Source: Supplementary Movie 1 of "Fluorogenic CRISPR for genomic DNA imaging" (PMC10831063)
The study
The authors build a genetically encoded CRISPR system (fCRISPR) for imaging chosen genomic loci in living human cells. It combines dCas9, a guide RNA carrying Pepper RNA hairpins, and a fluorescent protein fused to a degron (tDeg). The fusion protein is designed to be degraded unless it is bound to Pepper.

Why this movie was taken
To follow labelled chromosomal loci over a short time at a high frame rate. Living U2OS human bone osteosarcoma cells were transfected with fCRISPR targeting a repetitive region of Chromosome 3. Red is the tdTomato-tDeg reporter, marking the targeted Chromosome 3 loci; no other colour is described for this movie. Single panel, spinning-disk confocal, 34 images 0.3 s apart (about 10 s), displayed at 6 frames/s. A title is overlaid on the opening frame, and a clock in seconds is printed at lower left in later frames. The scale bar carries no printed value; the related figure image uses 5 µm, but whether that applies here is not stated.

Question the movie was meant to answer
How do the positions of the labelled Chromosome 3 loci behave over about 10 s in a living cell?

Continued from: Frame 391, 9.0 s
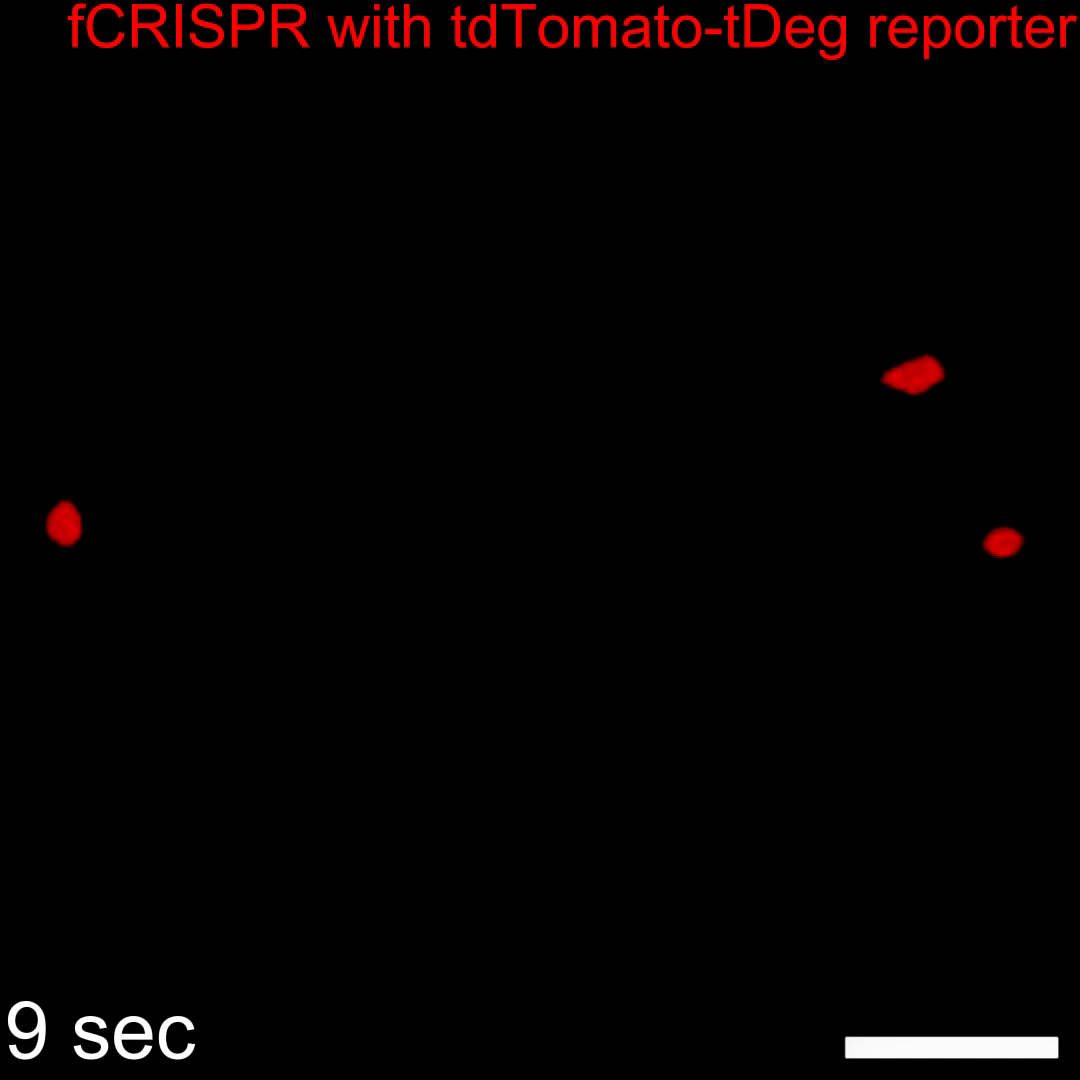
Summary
Guide RNAs position many dCas9 complexes along a Chromosome 3 repeat, and their Pepper hairpins hold tdTomato-tDeg. By design, Pepper binding protects the reporter from proteasomal degradation, so signal concentrates at the locus. Here three loci, two near each other and one distant, remain visible from clock 0 to 9 s. The opening title occupies no biological time.

The loci fluctuate around nearly fixed positions, as chromatin held by its own polymer and crowded surroundings should. The upper and distant loci each make one apparent step of about 0.2 µm around label 6.7 s, and the distant one goes more than halfway back sideways by label 6.9 s. The distant locus shrinks to a sliver at label 7.6 s and refills one step later, more consistent with focus or a display cutoff than with reporter loss and replacement. The lower focus is also unusually small then, so a shared dip in focus or illumination may have contributed. Brief common stretching or shifts (labels 2.8 and 8.3 s) do not persist, and over the whole movie the loci's steps are not correlated with one another.

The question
Over about 10 s, the Chromosome 3 loci jitter locally without sustained travel. If the bar is 5 µm, each locus scatters by only 60–70 nm around its mean position along each axis, with a total range of about 0.25–0.36 µm. Typical displacement is about 0.1 µm over 0.3 s but only 0.11–0.14 µm over 2 s and 0.13–0.17 µm over 6 s, so it levels off as confinement predicts. Successive steps tend to reverse, which strong tethering would do, but so would position error. Outline changes probably inflate the short steps: in the companion fCRISPR movie, with softer display contrast and the same assumed bar, loci move about 50–75 nm over a similar time. A shared nuclear or stage jitter of about 50 nm would have made the three loci's steps clearly correlated, and it was not seen. The movie answers only partly: the limited range is clear, but the size of true motion is not, and nothing here separates thermal from ATP-driven movement or shows depth.

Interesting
1. All three loci are about equally mobile. The distant locus has the largest difference between first and last positions (about 0.23 µm), but its scatter matches the others', so this does not show looser chromatin. Separation within the pair varies between about 4.4 and 4.7 µm. Moderate confidence that any difference is below the error here; tracking many cells with fixed-cell controls and ATP depletion would test it.

2. The upper focus is the largest and is elongated near one diagonal in most acquisitions, despite brief swings, whereas the distant focus has no preferred axis and the lower one only a weak one. An extended array or poorly resolved sister loci could explain this. Low to moderate confidence, because optics can impose a common axis, as the similarly aligned foci in the companion fCRISPR movie suggest. A small spot beside the lower locus in a single acquisition (label 2.3 s) is also unexplained. Raw intensities, super-resolution imaging and a cell-cycle marker, comparing G1 with G2, would help.

3. The distant locus lies about 20–22 µm from the pair, if the bar is 5 µm. The authors' companion movies, in which background signal outlines the nucleus, show three Chromosome 3 loci inside one nucleus, so one large U2OS nucleus is plausible here, though two nuclei are not excluded. A DNA stain, scale calibration and z-stacks would decide, and would test whether the sliver was an axial excursion.

